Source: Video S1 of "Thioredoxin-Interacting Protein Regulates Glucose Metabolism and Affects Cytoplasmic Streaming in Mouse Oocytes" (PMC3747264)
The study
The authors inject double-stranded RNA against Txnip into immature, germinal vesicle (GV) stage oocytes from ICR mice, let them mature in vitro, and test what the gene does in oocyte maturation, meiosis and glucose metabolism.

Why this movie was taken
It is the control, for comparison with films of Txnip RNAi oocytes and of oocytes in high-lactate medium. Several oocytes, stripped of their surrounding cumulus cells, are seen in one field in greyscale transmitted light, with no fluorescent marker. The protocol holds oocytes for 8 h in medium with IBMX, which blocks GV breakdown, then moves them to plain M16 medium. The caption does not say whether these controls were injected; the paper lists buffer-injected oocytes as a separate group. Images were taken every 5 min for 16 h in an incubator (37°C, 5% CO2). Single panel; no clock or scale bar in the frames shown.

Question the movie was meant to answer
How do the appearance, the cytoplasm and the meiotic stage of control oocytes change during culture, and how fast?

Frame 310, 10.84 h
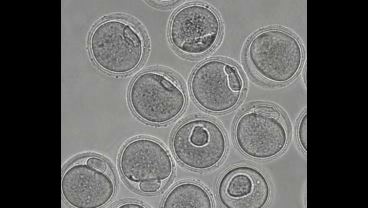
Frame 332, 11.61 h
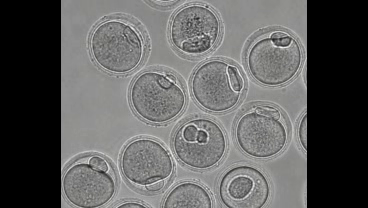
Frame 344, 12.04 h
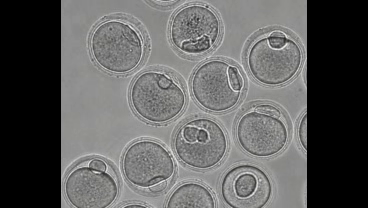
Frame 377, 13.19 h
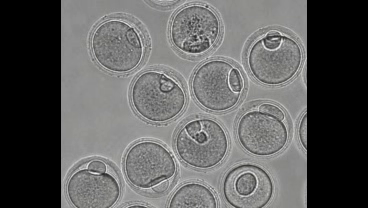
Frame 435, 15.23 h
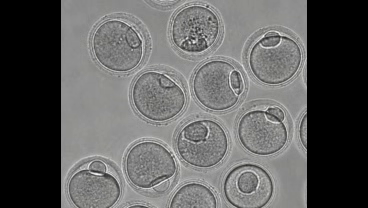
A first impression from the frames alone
Polar body that looked divided for about two hours becomes one body again within minutes. Frames: two rounded bodies touch at 11.61 to 13.23 h and become unlike (one pale and wedge-shaped, one small and dense). A single lobed outline is present by 13.68 h, and the notes place the neck widening at 13.30 to 13.40 h. Inference: either an ingressed furrow never abscised and regressed, or two cells truly fused. The contrast difference between the halves before merging suggests their contents were partly segregated, which makes late regression or fusion surprising.

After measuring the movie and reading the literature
A polar body splits into lobes, then rejoins
In one untreated mouse egg the small discarded sister cell looked like two unequal blobs for over an hour and a half and then became one again within about 10-15 minutes, probably because it is a restless, squeezing cell that never finished dividing rather than because two cells fused.

What cannot be tested here comes first. The film has no membrane, dye, chromatin or myosin signal and no z-stack, so whether the two lobes were ever truly separate, and what force moved them, is unknown.

What is seen: after meiosis I a mouse egg carries a small sister cell, the first polar body. In the central oocyte of this control film it lies face-on. The file repeats frames; 458 frames hold 192 real exposures, one per 5 min. The body is a single sphere to about 10.2 h, pushes out a small bud and takes it back by 10.7 h, buds again at 10.8 h, and by 11.6 h looks like two touching spheres. At 13.2 h the boundary starts to open, and within two or three exposures there is one body, which stays one. The boundary stands 21-57 grey levels above the lobes when tracked, and 6-16 after merging. A cruder fixed-line version overlaps between the two states, so the images carry the claim and the numbers support it.

The reader's interpretation is partly supported. A neck that never sealed and later relaxed fits well. Unlike contrast as a sign of segregated contents does not: the lobes were alike at first, and the large one brightened as it slid to the oocyte's edge, probably an effect of optics.

How common is it? Of ten polar bodies examined, two look like two bodies and rejoin (centre; lower left, 9.3 to about 10.1 h). One more narrows to a deep waist and refills, and one is weak. Five show no clear case, one is unreadable, and the bottom-right one stays single throughout. The long episode is one of ten. The two treated movies show no clear polar bodies and cannot test it.

The simplest reading is that some first polar bodies in this dish constrict or bleb reversibly. Failed furrow, true fusion and overlap in projection remain possible, chiefly because the small lobe shows a full ring for roughly an hour.

The source paper uses the polar body only as a maturity mark. Fig 3A shows this field's end state with one body, Fig 8 draws a smooth one, and Table 2 only counts stages. The nearest paper opened describes amoeboid and ruffling human second polar bodies. What is left as new is modest: the mouse first polar body, and lobes that look separate yet rejoin. A practical caution follows: a 'divided' polar body in a snapshot may be a passing shape.

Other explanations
1) Cytokinesis-like furrow without abscission that regressed: about 0.13. For: two rounded lobes and a long stable phase. Against: an earlier small bud that was reabsorbed. No spindle or chromatin label, so untested. 2) Complete separation, then true membrane fusion: about 0.06. For: full ring in the centre, apparent gap at lower left. Against: repeated lobing, and the third case whose waist reverses without a gap. Untested. 3) Projection only, one lobe turning behind the other: about 0.08 as the whole account. Overlap plausibly explains the changing contrast; against it, the open neck at e160-e161 and two edge-on or oblique cases in which the outline itself narrows and refills. No z-stack, so untested. 4) Repeated frames, splice or focus jump: about 0.01; distinct exposures change smoothly and neighbours stay in place.

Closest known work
Nearest: PMC11989818 (opened, keyword passages), time-lapse of human second polar bodies: amoeboid 120/282 (42.6%), ruffling that expands and contracts, shrinking, fragmenting. Same: a polar body actively changes shape after extrusion. Left as new: mouse first polar body, and lobes that look separate and rejoin, not described in the passages read. Others opened: PMC4059947 cites repeat scoring of human first polar bodies, fragmentation 11.1% then 22.8%; change with time, no reversal. PMC13226715 mouse fetal germ cells with blebs that form and retract, actin rising at contraction; other cell and stage. PMC8065111 polar blebs and unequal pressure destabilise furrows; analogue only. PMC10654508 midbody between mouse egg and first polar body; not division within it. PMC3179692 second polar body extrusion; returned passages do not cover this.

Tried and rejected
Repeated frames or splices as cause (rejected). Watershed area before and after merging (unusable, leak). Bottom-right fixed-line control (unusable, drift). Radial fits for volume conservation (too unstable; a first run, a check, gave no output). Contrast difference as proof of segregated contents (not supported: it appeared as the lobe slid off the ooplasm). Recurrence in S2/S3 (no clear polar bodies). The idea that all first polar bodies here do this (rejected, 5 of 10 show no clear case and bottom-right stays single). Ten searches of open titles and abstracts found no report of mouse first polar body lobes rejoining; a report in full text or closed papers would be missed.

